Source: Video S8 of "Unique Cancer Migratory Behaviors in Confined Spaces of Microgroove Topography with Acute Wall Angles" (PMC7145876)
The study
The authors cast PDMS microgrooves (100 µm wide, 40 µm high, fibronectin-coated) with wall angles from 60 to 120°, and compare how normal (MCF10A), invasive cancer (MDAMB231) and non-invasive cancer (MCF7) human breast epithelial cell lines move along the walls. Speed and persistence (distance travelled before turning by more than 90°) are measured.

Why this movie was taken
It is part of the tests of myosin II's role in migration along acute walls. It shows MDAMB231 cells along an acute angle wall (exact angle not stated for this movie) treated with blebbistatin, a myosin II inhibitor, at 5 µM (the caption prints "5 M"). Unlabelled transmitted-light time-lapse, no fluorescent marker; single panel, 10× objective. The groove structure runs horizontally; which line is which edge is not labelled. Methods give one image every 5 min; the printed clock runs 0:00 to 18:35, consistent with h:min. Scale bar 100 µm.

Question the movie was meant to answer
How do invasive cancer cells move along an acute wall when myosin II is inhibited, including their direction, persistence and shape?

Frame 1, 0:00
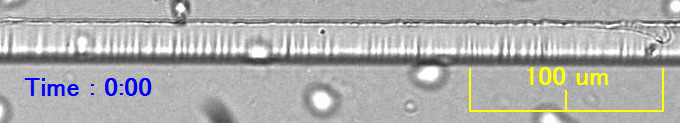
These MDA-MB-231 cells, invasive mesenchymal breast cancer cells, are being tested for how they crawl along an acute wall with myosin II weakened. Such cells normally advance by polymerising actin at the front, gripping fibronectin through integrins, and using myosin II to contract the cortex and pull the rear free. Contractility also helps keep front and rear distinct, so inhibition could change shape, rear release and turning. Blebbistatin blocks myosin II's ATPase cycle and its force production, but leaves actin assembly running; 5 µM probably inhibits only partially.

The strip between the thin line and the thick dark band is probably the wall in projection, its fine striations belonging to the PDMS. The thin line is sharp and the band blurred, so the line is probably the bottom corner that cells follow, and the band the wall's upper edge, about 40 µm higher and leaning over the groove floor. A sharp cell in the strip is therefore probably low in this undercut, on the floor, the wall or both.

At the start, one cell is already spread and elongated near the right end of this corner, with a curved, thin-edged broad end and a slender process tapering leftward along the line. That suggests a front and a trailing tail, but one frame cannot give its direction. The bright round bodies elsewhere are blurred and show no spreading, so they are probably defects or debris rather than cells.

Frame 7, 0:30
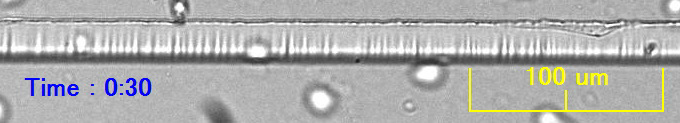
The cell is travelling left along the corner, which reverses the tentative front-and-tail reading: the slender process leads and the broad, rounded end is the rear. Over 30 minutes the body advances roughly 30 µm, about 1 µm/min, without turning, while the thin process reaches ahead along the line. Actin polymerisation and new fibronectin adhesions probably drive that narrow front, with the corner confining it to one axis.

For the first 20 minutes the rear keeps its smooth, rounded outline and follows steadily, so detachment still works; residual myosin II under this modest dose, or tension from the front with adhesion turnover, could explain that. By 0:25 the rounded rear has given way to a thin taper, making the cell spindle-shaped with processes at both ends. The taper ends about where the rear stood at 0:20, with at most a faint thread beyond it over ground the cell had just covered. A lagging adhesion drawn into a tail is therefore more likely than a new rearward protrusion, which weak contractility could also allow.

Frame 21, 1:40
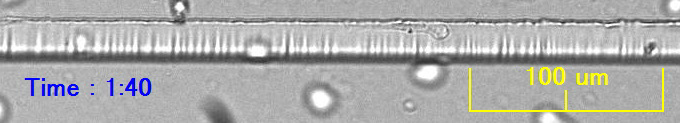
The cell keeps crawling left along the corner without turning. Its rear advances about 90 µm in 70 minutes, or roughly 1.3 µm/min, so invasive migration clearly continues under this dose of blebbistatin.

The rear taper stays nearly in place until 0:40 while the body moves ahead, briefly pinched into two lobes. By 0:55 it has been pulled in and the rear is blunt again, after covering about 30 µm in 15 minutes. This strengthens the view that a lagging adhesion held it and then let go. Residual myosin II, front traction and adhesion turnover could all have freed it.

The cell then moves as a bulbous rear behind a long, thin leading process. At 1:30 it is drawn out very thin, and by 1:40 the region ahead of the bulb has thickened, probably as cytoplasm moves forward. The dark speck drifted in from outside and apparently stuck to the process, so it is not an organelle.

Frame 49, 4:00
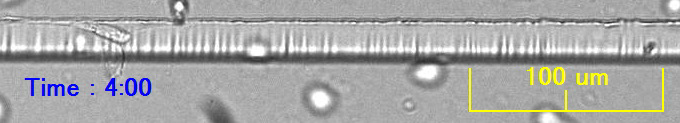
The cell keeps crawling left with its polarity intact, then slows sharply. Until 3:15 its bulbous rear covers about 140 µm at roughly 1.5 µm/min behind a thin process about 40 µm long, and it leaves no lasting tail. Front protrusion, rear release and axial guidance therefore still work together under this dose, probably through actin assembly, adhesion turnover and any residual myosin II.

After 3:15 the rear advances only about 22 µm in 45 minutes. The bulb and process merge into a shorter, thicker wedge tilted away from the corner, suggesting cytoplasm moving forward while front advance weakens.

Meanwhile a second spindle-shaped cell arrives across the groove floor, in the same sharp focus as the first. Its long process reaches the overhanging edge by 2:50. Between 3:55 and 4:00 its rear springs forward at least 20 µm, and the shortened cell slides under the edge and lies against or beneath the first cell. Such a jump suggests stored tension released as rear adhesions fail, by elastic recoil or residual contractility. Contact could explain the first cell's slowing, but it slowed before any clear body overlap, so a spontaneous pause or an unseen touch from the thin process remains possible.

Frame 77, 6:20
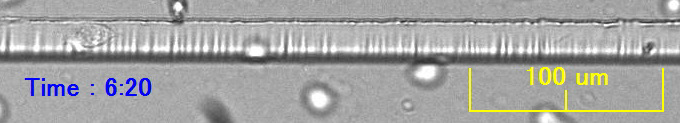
The first cell resumes its leftward run, so its slowdown was a pause rather than lost polarity: its rear advances about 50 µm between 4:00 and 4:45, just over 1 µm/min, before it leaves the view. Recovery after the second cell's arrival does not settle whether contact caused the pause.

The second cell passes fully under the overhanging edge and spreads in the undercut, by 4:25 sending a thin process rightward to the corner. By 4:45 its long process points left instead, and its body shifts about 20 µm that way by 5:10. One front has probably outcompeted the other through stronger actin assembly and adhesion.

That run is brief. The body then stalls, tapered at both ends, and drifts slightly back as its right taper shortens and then the left process withdraws. By 6:20 it is a compact oval about 20 µm long without a clear front. Partial myosin II inhibition might weaken its polarity, but crowding, spontaneous repolarisation or early mitotic rounding are possible; one cell cannot decide.

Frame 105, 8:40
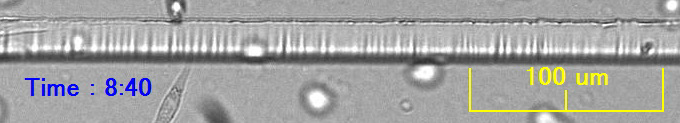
The second cell repolarises and resumes its leftward run, so the compact oval at 6:20 was a reversible pause; this argues against early mitotic rounding. By 6:45 it has rebuilt a long leading process, and its body has moved about 17 µm. By 7:05 it is a spindle nearer the corner with a tapered rear. That rear lags at 7:10 and then springs forward about 27 µm by 7:15, leaving a ragged blunt end that soon exits. Actin-driven protrusion probably stretches the cell until its rear adhesions fail; recoil and residual myosin II could then pull it in, so rear release still works under partial inhibition.

A third cell enters on the groove floor by 7:55. At 8:15 it is irregular and ragged, with a process to the right; by 8:40 it is a spindle, its pointed process reaching toward the overhanging edge. It probably tried one front before committing to another.

At 8:40 a thin process about 25 µm long reaches back into the undercut from the left. It could be a returning cell or a newcomer, so a reversal is not established. A separate blurred cell lies along the overhanging edge there, probably well above the corner.

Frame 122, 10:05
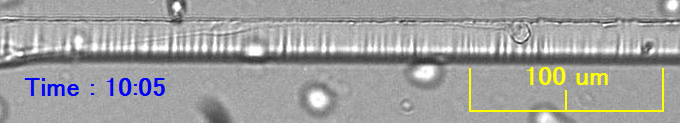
Two cells now migrate toward each other along the corner, so it guides movement without setting direction. From the left, the process seen at 8:40 becomes a long rightward front whose tip advances roughly 115 µm at about 1.3 µm/min along the corner. Its spindle-shaped body follows, in view by 9:00, at about 1.1 µm/min and draws out a thin strand some 100 µm long. Body and front thus keep pace while the rear lags, as slow adhesion release under weakened myosin II might allow, but there is no untreated comparison here. Whether this cell is a returning one remains unknown.

From the right, a new cell runs left behind a thin process. Its rear speeds up from about 1.4 to 1.8 µm/min after 9:20 and becomes an 11 µm round bulb by 10:05, leaving no tail, so rear release still works.

The blurred cell on the overhanging edge creeps rightward more slowly, about 0.4 µm/min after 9:00. Its defocus puts it near the top, fitting earlier work in which cancer cells climbed 40-µm groove walls [PMC5484713].

The third cell leaves without crossing: its body backs away while its tip stays fixed at 8:55, so the process near the edge was probably a trailing tail or failed front.

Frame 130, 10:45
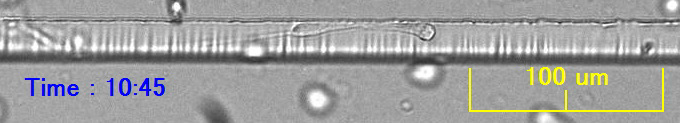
The two approaching cells now overlap or nearly so, yet neither stops or turns, so any contact has not yet made them retreat. The leftward cell's rear advances about 49 µm in 40 minutes, about 1.2 µm/min overall, even as it changes from a round bulb to a granular wedge around 10:20-10:30, then rounds again by 10:40. Cytoplasm probably shifts forward and the rear rounds up again, with adhesion turnover and residual myosin II helping it release.

The rightward cell also keeps moving: its body advances roughly 1 µm/min while the thin strand behind clears the left side, leaving a rounded trailing end by 10:40. Its rear therefore catches up after lagging far behind. At 10:45 the overlapping processes cannot be assigned to either cell.

The blurred cell at the overhanging edge spreads at about 10:20 into a broad, granular sheet with a thick oblique margin, lying over the strip and the corner line. It stays out of focus while the corner cells are sharp, so it is probably on the upper surface or high on the wall, above them. It shows that some cells ignore the corner and spread over the structure, although the climb itself is not resolved.

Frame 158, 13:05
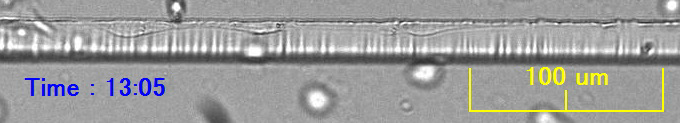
The two oppositely moving cells slide past each other rather than turning back. Their bodies form two lobes at 11:10 and share one outline at 11:30, but a dark knot that forms at the leftward cell's rear at 11:15 can be followed: it moves left through the merged outline and sits behind the left-hand body by 11:55. The cells therefore did not rebound and exchange directions. In earlier groove experiments highly cancerous cells likewise passed each other [PMC5484713], so this need not reflect blebbistatin. Between 11:55 and 13:05 both advance only about 0.3 µm/min, far below the earlier 1-1.8. Contact or lingering cell-cell or matrix adhesions could explain this; steady myosin II inhibition alone explains it poorly, since cells ran faster earlier. Their rears look ragged by 13:05, perhaps from slower release.

A further cell enters from the left along the corner, its sharp outline passing beneath the blurred spread cell from 11:25. By 12:20 a rounded rear follows a long corner-bound process. It advances nearly 30 µm by 13:05, slowing as it nears the leftward cell, and from about 12:45 their thin processes form one continuous line, so they may already touch.

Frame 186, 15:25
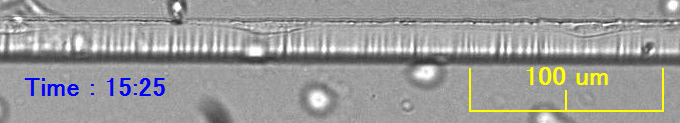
The three cells in the undercut now behave very differently under the same dose. The rightmost cell keeps its axis: its body travels about 80 µm rightward, near 0.6 µm/min, faster than just before but below the earlier runs. Its ragged rear gathers into a knob by 13:20, flattens by 13:50, and stays behind as a thin tail until about 14:20 while the body moves on; by 14:50 it has been pulled in. Rear release was delayed but not blocked.

The two cells that were converging turn back between about 13:00 and 13:30. The middle one shifts right first, and by 13:20-13:30 the left one retreats, moving about 60 µm leftward to the edge of view. The middle cell peaks at about 13:35, returns about 19 µm by 14:10, goes right again until 15:05, and is moving left by 15:25, with little net progress and both ends tapered. Near-simultaneous reversal after their processes lined up suggests contact-induced repolarisation, though touching is not resolved. The later shuttling probably reflects competing fronts; partial myosin II inhibition could contribute, but the persistent neighbour shows it does not prevent stable polarity.

The oblique margin of the blurred upper cell shifts beyond the corner line while its granules move, so that cell is alive.

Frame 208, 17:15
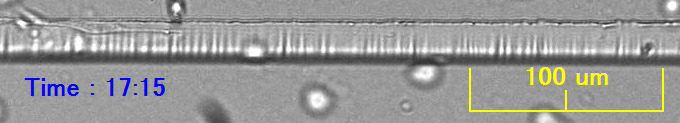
The middle cell settles its competition between fronts and commits to a leftward run, so its shuttling was temporary. Its body travels about 90 µm, mostly at 0.6-0.9 µm/min and nearer 1.4 µm/min after 16:55. The old right end stays anchored until 15:45 while the body leaves, stretching into a thin tail about 45 µm long that then follows at nearly constant length. Actin-driven advance probably outpaces rear release at first, as weakened myosin II could allow; persistent adhesions alone could do the same. Because the tail later keeps pace, detachment is delayed but not blocked.

The rightmost cell keeps its direction, its rear moving roughly 0.85 µm/min until it leaves the view by 16:55. It has now crossed the whole visible corner, about 350 µm, without turning back. The left cell also exits by about 16:20. The oblique margin of the blurred cell persists across the corner line and shifts rightward. By 17:15 the middle cell's front lies close to it in projection, but the two differ in focus, so they are probably at different heights and contact is doubtful; no turn has followed.

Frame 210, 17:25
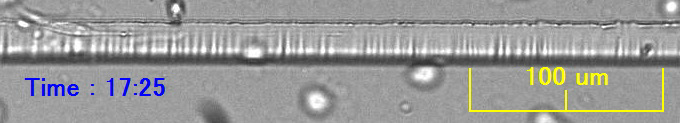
The middle cell now brings its rear forward quickly as its body nears the blurred oblique cell in projection, so rear release is efficient here despite blebbistatin. A small knot on the thin tail travels about 23 µm leftward in 10 minutes, an even 2.3 µm/min or so, faster than its body moved during most of this run. The body's back edge seems to advance less, perhaps 14 µm, and the body becomes a shorter, thicker lens, so the cell is probably compacting as well as advancing. Loss of the last rear adhesions could let stored membrane and cortical tension pull the tail in, aided by residual myosin II; the frames cannot separate these.

The cell's leading end now overlaps the oblique cell in the image. Slowed front advance there could explain the bunching, but the oblique cell is out of focus and probably lies higher, so contact and a stalled front are both unsupported. The middle cell has not turned.

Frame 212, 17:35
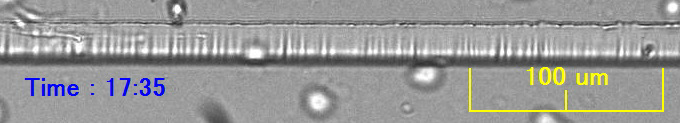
The middle cell keeps its leftward run and pulls body and tail forward together. The knot at its tail end travels about 23 µm in 10 minutes, again near 2.3 µm/min on average, but it covers roughly 14 µm in the first 5 minutes and 9 µm in the next. The back of the body now moves by a similar amount, about 20 µm, so the compaction seen earlier has largely given way to translocation, which weakens the idea that a stalled front was bunching the cell.

The remaining tail ends in a brighter, blunter knot, probably because retracting membrane and cytoplasm gather there. Front traction, elastic recoil and residual myosin II could all contribute; at this dose, rear retraction clearly remains possible.

The cell's sharp lower outline continues past the blurred oblique cell toward the left, so it is probably passing beneath that cell rather than stopping against it. The overlap has not produced a turn.

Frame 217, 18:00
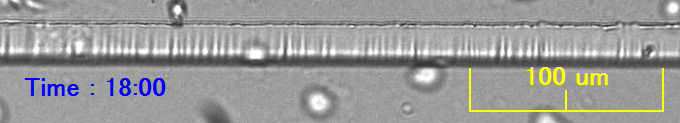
The middle cell finishes its leftward run without turning and leaves the view by 18:00. Its tail end advances about 33 µm between 17:35 and 17:55, roughly 1.7 µm/min on average. The tail slows to about 1 µm/min around 17:40-17:45, then speeds up to about 2 µm/min before it exits. As it slows, the tip changes from a thin taper into a ragged cluster of small knobs, which the cell then carries along intact. Membrane and cortex probably bunch there as the last adhesions let go, pulled by front traction and perhaps residual myosin II. Rear release therefore still works under this dose.

The blurred oblique margin meanwhile draws back from the corner line toward the ridge. The middle cell kept its sharp outline and speed while passing it, which fits two cells at different heights; this is therefore weak evidence about collisions, and whether the two ever touched remains unknown. No sharply focused cell now remains along the visible corner.

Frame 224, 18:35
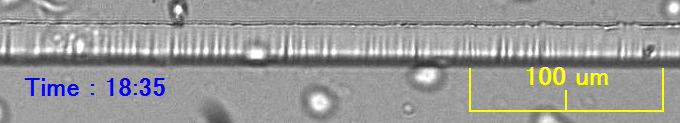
No spindle-shaped cell runs along the corner in these last 35 minutes, but a broad, flat, granular cell remains over the left of the strip. Its blurred granules place it higher than the corner, so it is probably part of, or next to, the cell that spread there earlier. Its concave left margin draws rightward, and one granule moves about 9 µm the same way, at roughly 0.5 µm/min until 18:10, then slows to about 0.1-0.2 µm/min; granules nearest the corner line drop away from it. Because margin and granules shift together, the cell is probably retracting that side as it slowly crawls, although cytoplasmic flow could add to the granule movement. No front is resolved.

Beyond the corner, a blurred curved edge, probably the oblique margin, creeps rightward without returning over the strip.

Overall, under this dose invasive cells still polarise, elongate and release their rears, with long runs broken by pauses and some reversals. Without an untreated comparison, this movie cannot show whether myosin II inhibition changed their speed or persistence.

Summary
MDA-MB-231 cells crawl along the corner under the acute, overhanging wall as slender spindles, probably because actin assembly and fibronectin adhesion drive a thin front that the corner confines to one axis. With myosin II partly inhibited, they still polarise and free their rears. The first cell runs left at 1-1.5 µm/min, pauses after 3:15, resumes after 4:00 and leaves the view. A second cell comes in from the floor, rounds into a frontless oval by 6:20, then repolarises and leaves by 7:30. From about 9:00 two cells approach from opposite sides, overlap near 10:45, slide past each other by 11:55 and slow to about 0.3 µm/min. Two converging cells reverse by 13:30. One of them shuttles until about 15:25, then runs left, stretches a long tail, retracts it and leaves by 18:00. Meanwhile a blurred cell creeps along the upper edge and spreads at 10:20, probably on the upper surface; a flat, granular cell remains there at the end.

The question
The movie answers this partly. Under 5 µM blebbistatin, invasive cells migrate in both directions, so the corner sets the axis but not the direction. Two cells cross essentially the whole view, about 340-350 µm, without turning back (0:00-4:50 and 8:25-16:50), so these are minimum run lengths. Other cells lose their front (6:20) or reverse (13:30). Cells are mostly thin, with a long leading process and either a bulbous rear (10:45) or a drawn-out tail (17:25). Sustained speeds are about 0.6-1.8 µm/min.

In the paper's untreated movie of this line on an acute wall (Video S6), two cells run one way for about 220 and 390 µm at 1.5-1.7 µm/min with compact bodies and broad, short fronts; one then leaves the corner. Treated cells thus look longer and thinner, with similar peak but more variable speeds. This is only suggestive: cells are few, the clip is about 4 hours, and wall angles, imaging and the degree of inhibition may differ.

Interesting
First, meeting cells respond differently: one pair slides past (10:45-11:55), whereas another reverses almost together (13:30). Sliding past was also seen in untreated cancer cells on grooves [PMC5484713], so the reversal is the more surprising case. Contact inhibition may be conditional, perhaps on front width or overlap. My confidence is good for the passing, low to moderate for contact causing the reversal. Labelling the cells in two colours and scoring many collisions, with and without blebbistatin, would test it.

Second, rears alternate between a smooth bulb and an anchored tail. Some tails retract at about 2.3 µm/min (17:15-17:35); others spring in by at least 20 µm within one 5-minute interval (4:00, 7:15). Adhesion lifetime, elastic recoil and residual myosin II could each set this rhythm. The shape changes are clear; the cause is not. Imaging paxillin and myosin light chain across a dose series, with laser cutting of tails, could separate these.

Third, a cell lost its front (6:20), then resumed its leftward run by 7:05. Polarity may carry a directional memory, or the match may be chance. My confidence is low, from one cell. Rac or Cdc42 reporters through many pauses could decide.

